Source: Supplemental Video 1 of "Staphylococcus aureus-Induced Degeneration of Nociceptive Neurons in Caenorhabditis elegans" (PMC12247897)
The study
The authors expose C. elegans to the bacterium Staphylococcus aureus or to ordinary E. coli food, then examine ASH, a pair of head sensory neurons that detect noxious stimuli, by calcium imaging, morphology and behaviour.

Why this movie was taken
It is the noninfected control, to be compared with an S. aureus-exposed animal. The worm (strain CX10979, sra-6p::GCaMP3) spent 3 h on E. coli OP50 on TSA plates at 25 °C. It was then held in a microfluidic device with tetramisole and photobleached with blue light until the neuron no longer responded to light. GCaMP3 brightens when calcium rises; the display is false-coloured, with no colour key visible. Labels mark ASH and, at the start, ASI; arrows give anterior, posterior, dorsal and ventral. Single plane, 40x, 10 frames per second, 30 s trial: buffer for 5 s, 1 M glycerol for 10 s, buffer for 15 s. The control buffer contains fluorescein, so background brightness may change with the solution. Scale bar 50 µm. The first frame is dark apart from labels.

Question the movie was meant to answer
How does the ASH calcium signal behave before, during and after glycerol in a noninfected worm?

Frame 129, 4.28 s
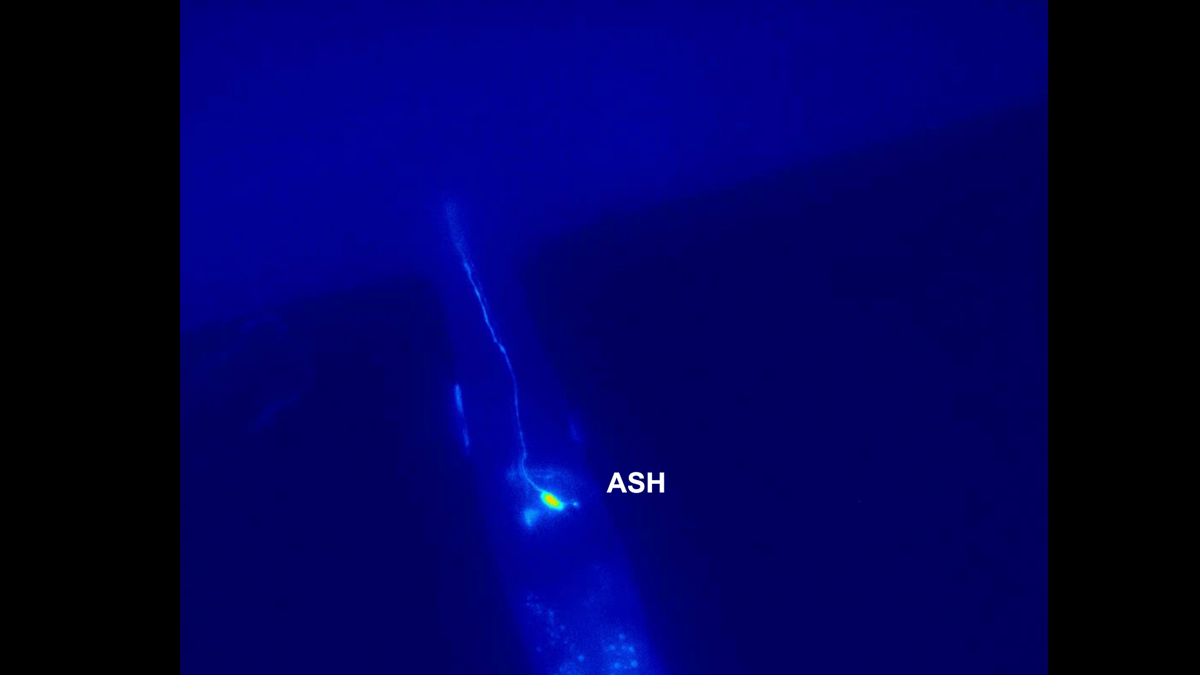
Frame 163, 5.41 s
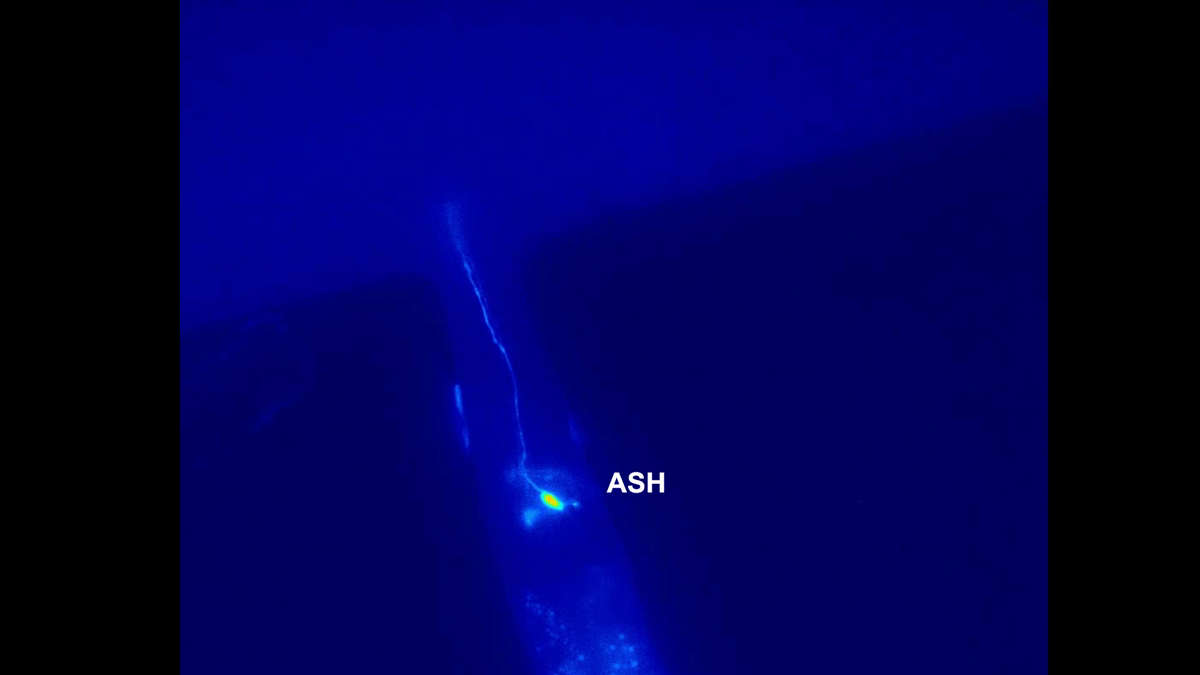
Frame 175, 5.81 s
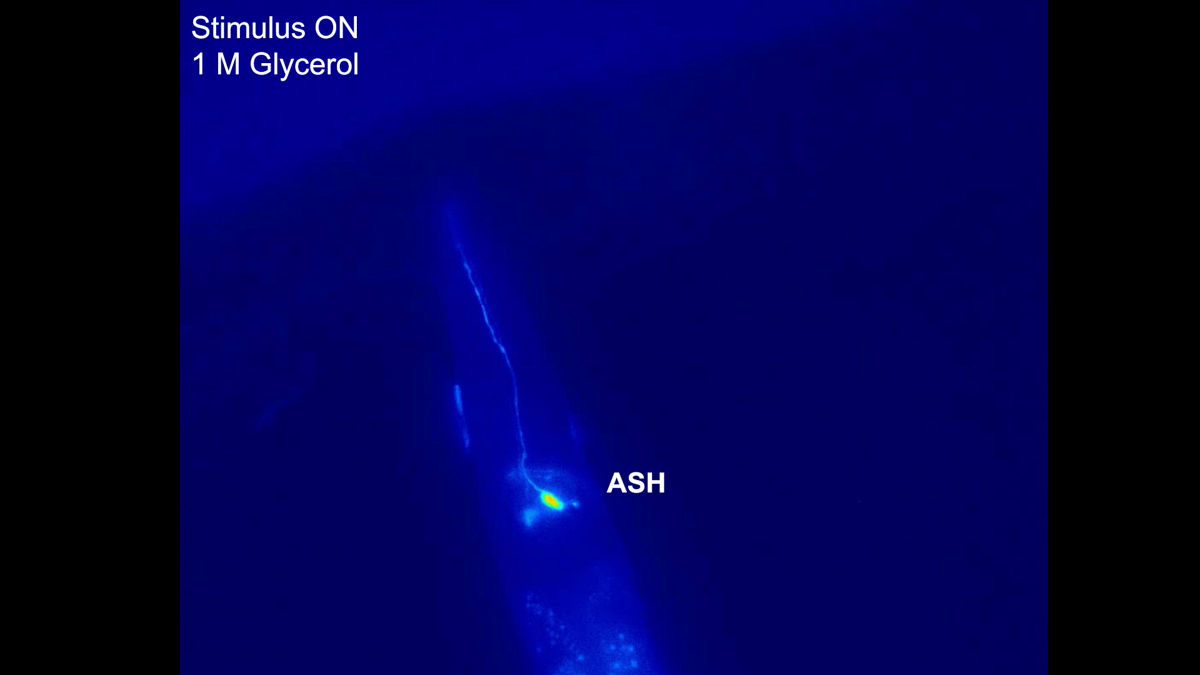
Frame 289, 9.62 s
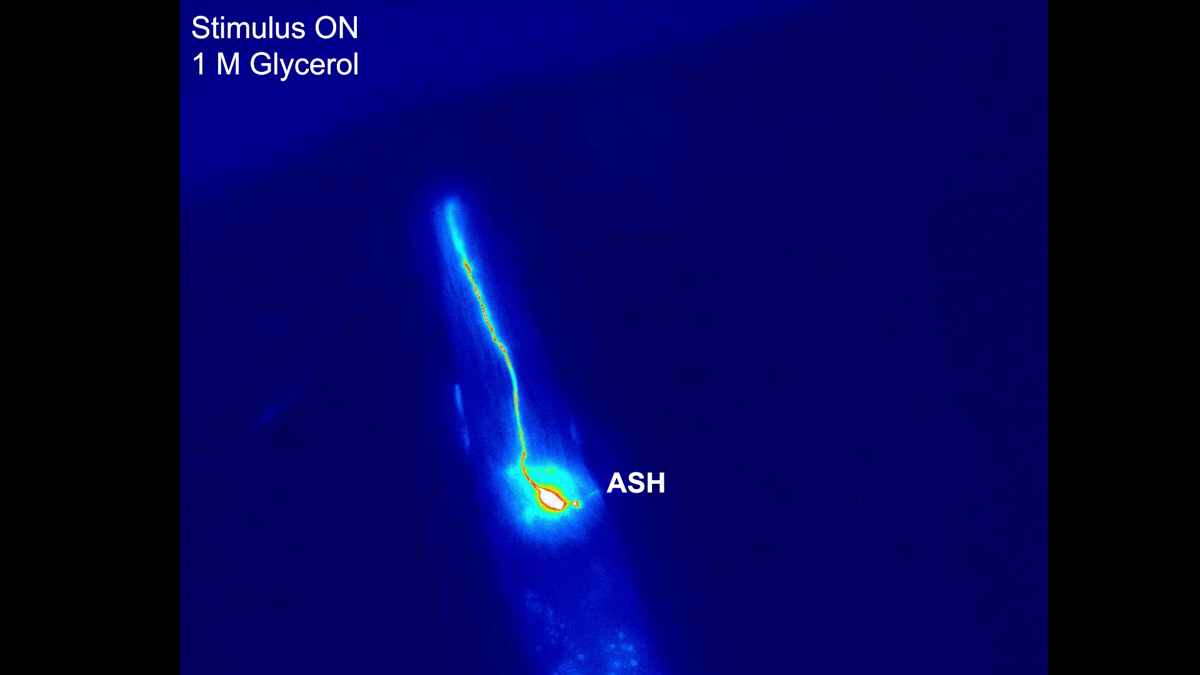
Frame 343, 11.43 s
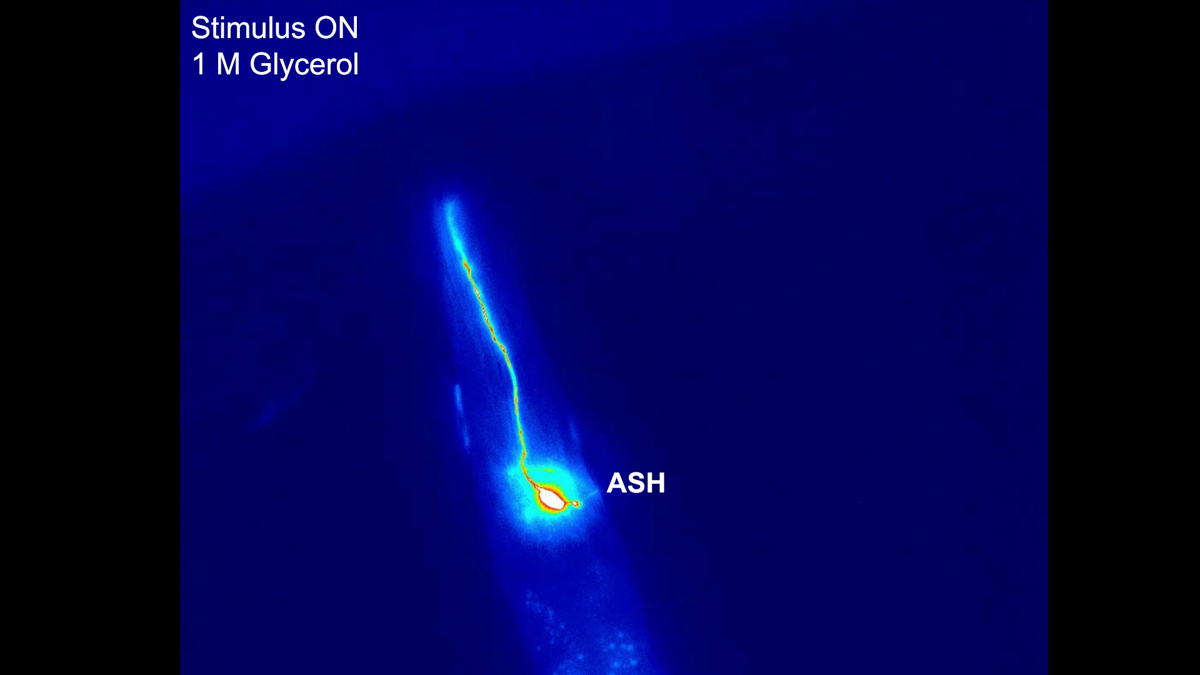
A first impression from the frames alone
Calcium rises in the ASH soma and nerve-ring region before the dendritic shaft, although the stimulus acts at the nose. Frames: after glycerol reaches the nose at 5.5-5.6 s, the soma is already brighter by 5.98 s and the soma and nerve-ring band clearly so at 6.85 s. The dendrite then still looks close to rest, and climbs strongly only between 7.68 and 9.42 s. Known: stimulus transduction occurs at the cilium, and voltage-gated calcium channels can admit calcium elsewhere. Inference: depolarisation may pass along the dendrite electrically and first open calcium channels in the soma and axon. The dendrite may be later because of channel placement, stronger buffering or slow filling. A nonlinear display, low dendritic signal or the other ASH in the ring could exaggerate the lag.

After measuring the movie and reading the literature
Axon region's calcium rises before the dendrite's
In two worms whose noses met concentrated glycerol, calcium signal in the nerve-ring region around a pain-sensing neuron rose about half a second or more before it rose in the process that leads from the nose, while the cell body led that process only slightly in one worm and not at all in the other.

ASH senses glycerol with a cilium at the nose, and the signal must cross a long dendrite to reach soma and axon. The first reader saw the soma and nerve-ring band brighten before the dendrite. No voltage recording, channel mutant, single-cell label or raw data is available, so the cause cannot be tested here; the timing can.

I converted the false colours to an index and compared pixels starting low on the scale. In the control worm the band reached +25 % at 6.00 s, the axon stub at 6.40, the soma rim at 6.60 and the dendrite at 6.73 s. At 6.05 s the dendrite had not measurably changed while the band was up 36 % and the stub 11 %. Stub and dendrite later reach the same amplitude, so the stub is not early merely because it responds more strongly. Band and stub precede the dendrite under four assumed colour mappings. Movement and scatter do not explain it.

In the infected worm the band again came first, at 6.80 s, but soma and dendrite reached +10 % together at 7.53 s. So band before dendrite holds in 2 of 2 worms, stub before dendrite in 1 of 1, and soma before dendrite in 1 of 2. Even in the control worm the soma's lead is 0.1-0.2 s, absent by +50 %, and reversed in the soma core under two mappings. The dramatic soma contrast in the stills is mostly colour scale, and the shaft is already up 36-51 % at 6.85 s.

The shaft rises nearly together, as expected if voltage crosses it quickly and calcium then enters locally. That is inference. Work in ASEL and AWC makes it plausible: EGL-19 is needed for soma but not cilium calcium in ASEL, and axonal calcium is faster than somatic in AWC.

Two results count against the simple account. The band falls slowest after glycerol, which suits near-saturation or another cell. The reporter also marks ASI and PVQ, and the other ASH may contribute. The stub, attached to the labelled soma, is the better evidence, but it was measured once.

The paper measures only the soma; Figures 1-4 and Supplemental Figures 1-2 show no compartment timing. The nearest paper opened, Ventimiglia and Bargmann, recorded ASH soma and axon; what remains new is the lag of the ASH dendrite. Decisive: unclipped raw recordings measured per compartment in the 13 control animals of Figure 1B, with one ASH labelled, then egl-19 and unc-2 mutants.

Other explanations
1. The band is largely another cell: contralateral ASH, ASI or PVQ. For: sra-6p also labels ASI and PVQ; the band leads by more than the stub and also falls later than it, as a different cell might. Against: the stub attached to this soma leads too; the ASI-like soma rises late (not +10 % until 6.8-7.3 s); ASI/PVQ axon release did not respond significantly to NaCl. The contralateral ASH is not excluded. Probability that it explains most of the band lead: 0.3. It does not explain the stub.

2. Display effect. It explains most of the striking soma-versus-dendrite contrast in the stills, because the soma is on the warm, clipping end. It does not readily explain band or stub, which start near the dendrite's level and lead under four mappings. Probability that it explains everything: 0.1.

3. Different indicator load, near-saturation or buffering per compartment with the same calcium entry. For: a band near saturation would rise early and fall late, as seen. Against: stub and dendrite have equal final amplitude. Probability 0.1.

4. Fluorescein change masking the early dendrite. For: background falls at 5.4-5.7 s and the tip trace dips. Against: proximal shaft outside the channel is equally late. Probability 0.05.

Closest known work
Nearest, opened: PMC5705214 (Ventimiglia and Bargmann 2017; passages read). Same: ASH GCaMP3 in cell body and axon under a noxious stimulus; sra-6p; AWC synaptic calcium faster than soma; text says calcium and pH changes were faster in axon than soma. Differs: NaCl, not glycerol; ASH axon and soma shown as time derivatives to look for two phases; no dendrite timing in the passages read. Left as new: the dendritic shaft lagging axon and nerve ring in ASH.

PMC6401061 (Shindou 2019; passages read). Same: nose stimulus, electrical spread, EGL-19 in all compartments, soma calcium dependent on it. Differs: ASEL, not ASH; no dendrite-versus-axon onset comparison in the passages read.

PMC9354622 (ASH octopamine; passages read). Same: ASH calcium recorded at soma and at the amphid ending. Differs: 1-octanol; dendrite excluded; no axon timing in the passages read.

PMC6664352 (review; search result only, not opened): general caution that soma, axon and dendrite calcium differ.

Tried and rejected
- Plain jet colour map: poor fit; replaced by an empirical colour path. Its true relation to intensity is unknown, so four mappings were tried.
- Soma core for amplitude: clips from about 7.2 s.
- Dendrite next to the soma and dendrite tip: background contaminated by haze and fluorescein respectively.
- Fraction-of-peak timing: unreliable because the soma clips; its adverse results are reported above.
- SDs in the a check soma-rim and stub rows, and the large Video 2 SDs in a check, are inflated, probably by label fading.
- My first statement that the whole order held under all mappings except soma-to-dendrite was too strong: it holds for fractional thresholds of band and stub versus dendrite, not for fraction of peak.
- Decay after glycerol as a second event: did not mirror the onset order.
- Motion, drift and repeated frames checked; they do not explain the result.
- Searches found no paper reporting an ASH dendrite lag.

